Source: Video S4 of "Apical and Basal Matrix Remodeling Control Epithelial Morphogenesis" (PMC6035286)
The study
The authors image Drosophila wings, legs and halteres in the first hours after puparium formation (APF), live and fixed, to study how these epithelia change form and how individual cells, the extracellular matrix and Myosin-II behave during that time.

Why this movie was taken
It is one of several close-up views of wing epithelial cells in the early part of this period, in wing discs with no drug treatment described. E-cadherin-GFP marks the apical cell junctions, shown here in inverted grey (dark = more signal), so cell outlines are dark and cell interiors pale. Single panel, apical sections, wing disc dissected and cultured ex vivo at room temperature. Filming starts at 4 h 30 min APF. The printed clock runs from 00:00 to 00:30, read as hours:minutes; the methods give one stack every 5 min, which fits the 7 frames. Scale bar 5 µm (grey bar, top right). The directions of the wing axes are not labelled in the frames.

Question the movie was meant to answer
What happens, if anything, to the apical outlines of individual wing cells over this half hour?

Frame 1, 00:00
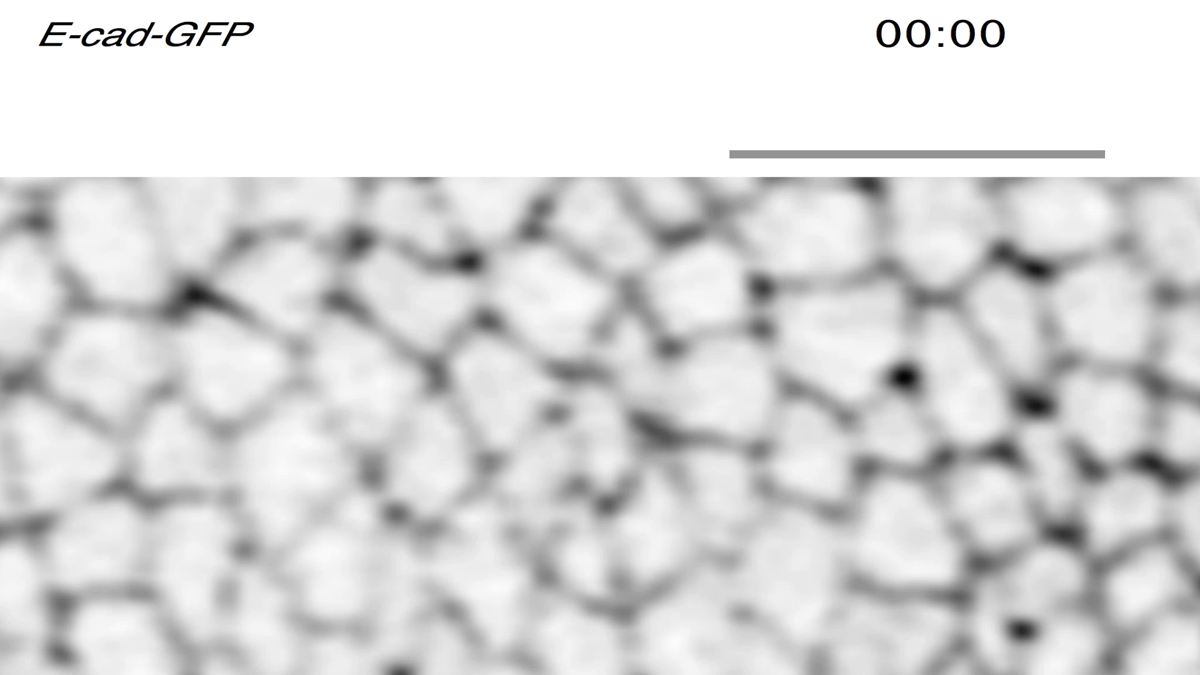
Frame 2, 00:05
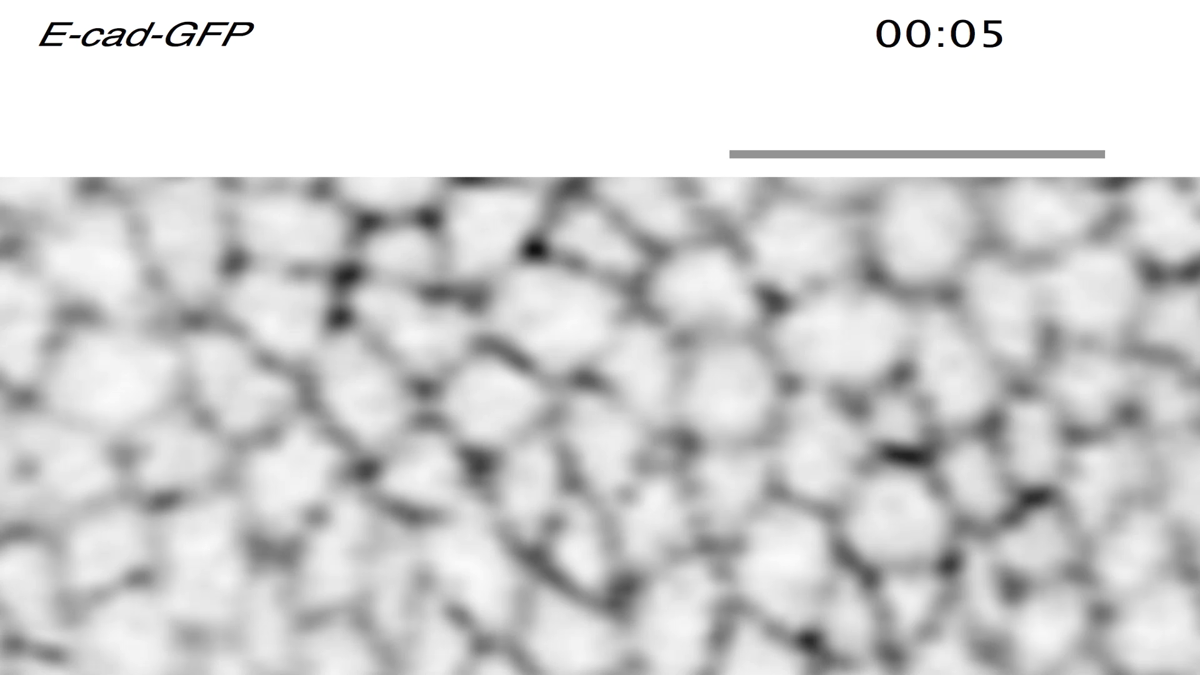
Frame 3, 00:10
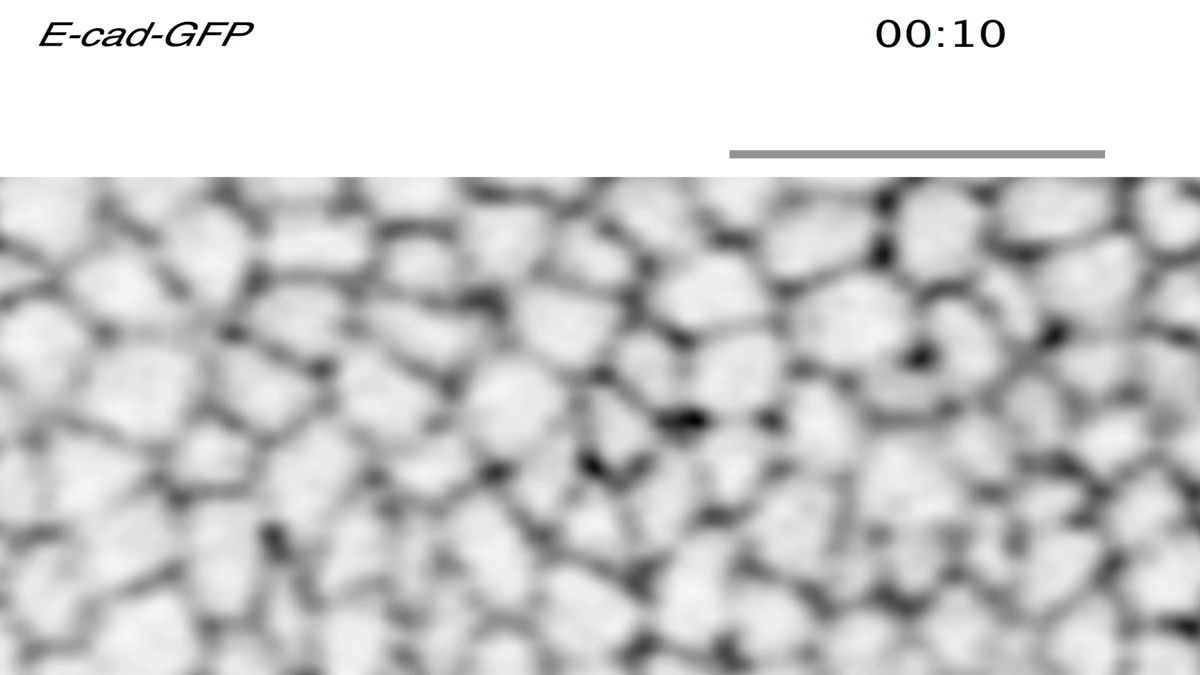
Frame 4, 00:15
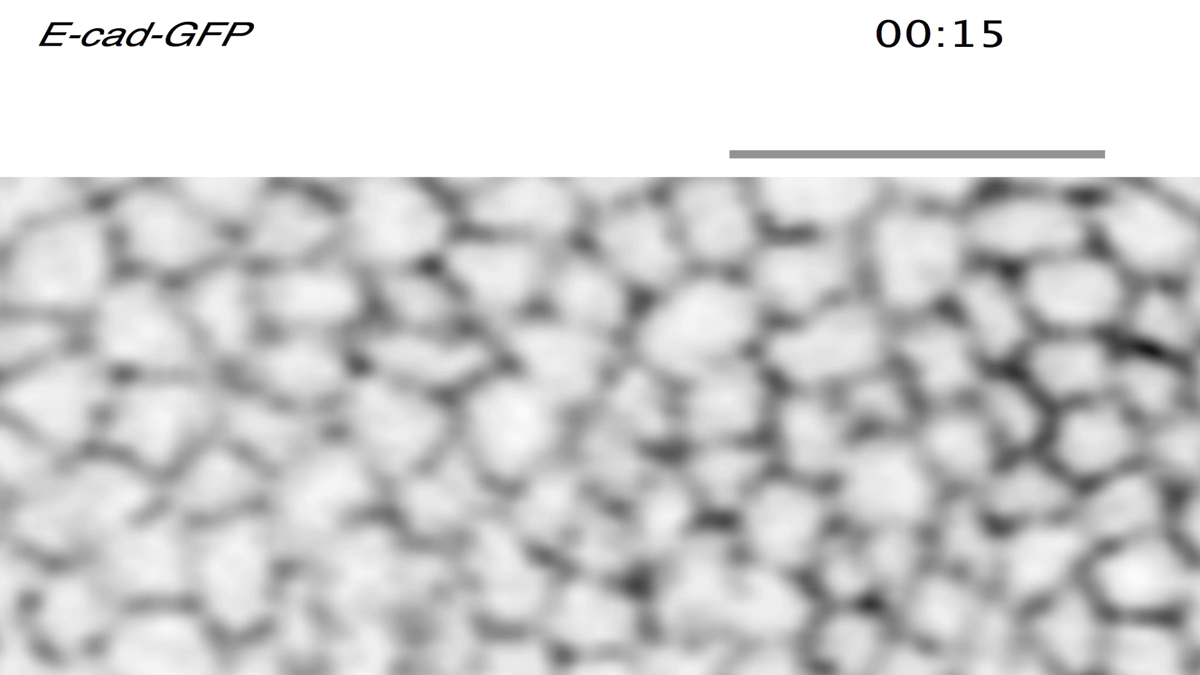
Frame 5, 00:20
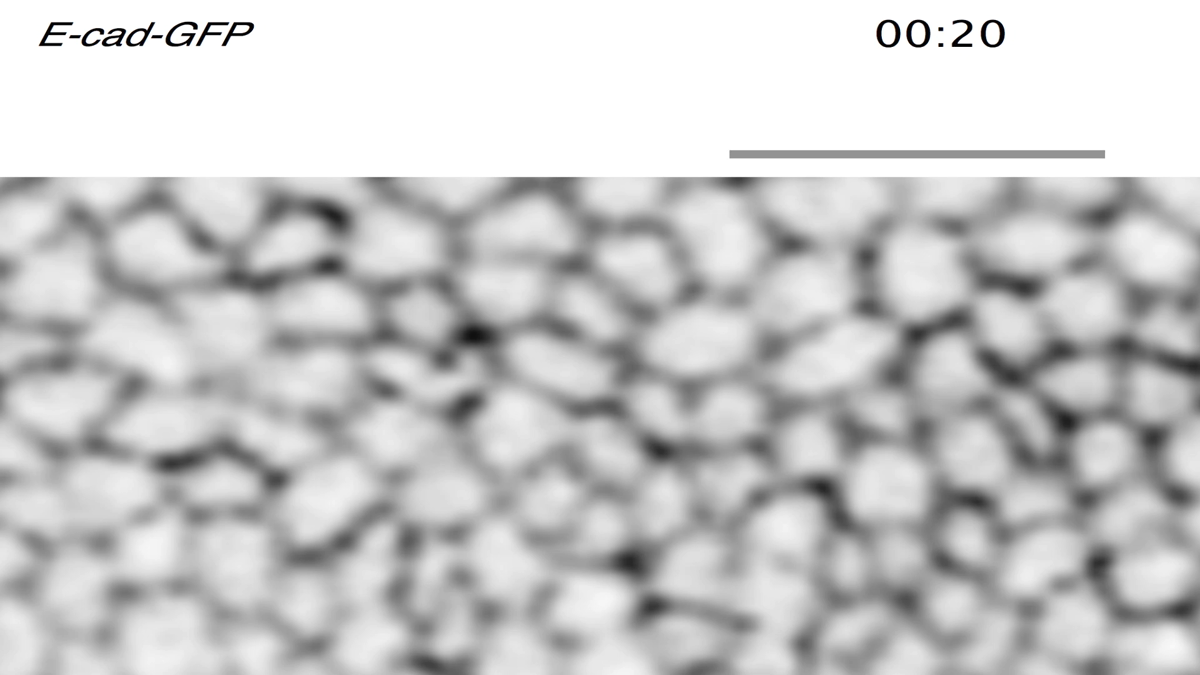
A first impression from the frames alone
Shared one-axis narrowing of apices, with little evident neighbour exchange, that slows and stops. Seen in frames: the patch shortens by roughly 8-10% per 5 min until 00:20, slows to 00:25 and does not rebound by 00:30, ending about a third shorter along one axis and only slightly narrower across it. Most followed apices shrink and become oblong, and additional cells come into view. The cells that can be followed mostly keep their neighbours. Established knowledge: at later hours this tissue is expected to extend by rearrangement and flattening. Inference: a contraction or a compressive pulse from surrounding tissue may deform cells first and be relaxed by exchanges later. Progressive tilt or curvature of the sheet could also produce an apparent one-axis shortening, although it would have to be large (about 50 degrees if the sheet began face-on).

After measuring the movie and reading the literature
Wing cells narrow together along one axis
In one patch of one early fly wing, all 34 cells that could be followed got shorter in the same direction over half an hour while mostly keeping their neighbours, and then stopped; the paper already shows this as its cell-shape-change example, apart from the accompanying loss of visible cell area.

As the fly wing is released from its matrix it becomes narrower and longer. This clip follows one small patch, in one disc, at 4.5-5 h after puparium formation.

What could not be tested comes first. The wing axes are unlabelled, no z-stack is available to measure the slope of the sheet, and the Rho-kinase-inhibitor movie was not opened. Cause and mechanism are therefore the paper's, not mine.

What is seen is clear. Of 35 whole cells in the first frame, 34 could be chained to the last; 34 of 34 lost height (median 0.67) and projected area. An independent affine fit gives vertical scales of 0.92, 0.90, 0.91, 0.92, 0.96 and 1.00 per 5 min, reaching 0.65 vertically and 0.93 horizontally. The narrowing is near-uniform in 6 of 6 windows. Of 71 contacts between followed cells, 61 persist; the ten losses mix possible exchanges with segmentation errors.

One description needs correcting. The burned-in text is stretched sideways, so the picture probably is too. After a 1.35-fold correction the cells start tall and become rounder; 'oblong' is mostly display.

The paper already says this. Video S4 is its example of cell shape change, and Figure 3D appears to show the same cells, with a coloured group falling to about 0.7 of its height. It reports AP-elongated cells becoming isotropic and rearrangements rare enough for about one here. Its fitted model even has shape change leading and partly relaxing as rearrangement accumulates (Fig S3D), which is close to the first reader's inference; this half-hour clip cannot test that order.

Several results go against a simple reading. Projected area falls about 40%, while the paper's mean apical area stays constant from 4 to 5 h. Two of two stage-matched close-ups do not repeat the loss (area 1.13 and 1.01-1.05), although the expansion movie gives 1.27-1.34, so the method can detect change. My first segmentation showed little area change and was rejected because it mishandled faint junctions. The whole-wing movie does narrow, slow and stop, by 15% over 45 min. Tilt of about 49° alone could mimic the result and would also look uniform; regional apical contraction or culture effects could contribute.

Verdict: a confirmed observation that is the paper's own illustration. What remains is one patch's unexplained area loss, of low interest without z-stacks and more discs.

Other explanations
1. Progressive tilt or curvature: about 12% as sole cause, 35-40% as contributor. For: area falls with no perpendicular gain; the wing is changing 3D shape. Against: needs about 49° from face-on; strain near-uniform (0.64-0.68 in 6 of 6 windows) and top/bottom junction contrast similar. A planar tilt would also give uniform strain, so this does not exclude it; the needed test is the z-stack, unavailable. 
2. Real regional loss of apical area: about 35% as contributor. For: affine, segmentation and 34 of 34 tracked cells agree, though all three share the same projection. Against: absent in S2 and S3 and in the paper's averages. 
3. Culture or phototoxic contraction: about 15% as contributor. For: authors suspect phototoxicity at high resolution reduces elongation. No test available. 
4. Display scaling changing over time: under 2%; text and bar look unchanged. 
5. Neighbour exchange as the main source of narrowing: about 5%; 61 of 71 contacts persist.

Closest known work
Nearest: PMC6035286 (source, opened): same process, movie and interpretation; left over is only this patch's area loss and within-clip time course. PMC11637009 (opened, passages): 3D mapping of pouch eversion from fixed time points to 6 h APF, finding active rearrangements the major contributor and cell elongation order lost between 4 and 6 h; differs in having no half-hour live strain of one patch in the passages read. PMC13728232 (opened, passages): matrix loss and curvature inversion near 1-1.5 h APF; earlier stage. PMC4574473 (search abstract only): later pupal wing, divided into divisions, rearrangements and shape change.

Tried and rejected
Peak-seeded watershed: unreliable on faint cells, disagreed on area, replaced by h-minima. Autocorrelation width: noisy. Kept-contact fraction as its own control: weak, shifted maps score high among few chance pairs. S6 tiles: registration failed at steps 1-2 and 5-6. Absolute areas in µm²: not claimed, bar label and aspect ratio doubtful. Order of shape change and exchange: not testable in 30 min.

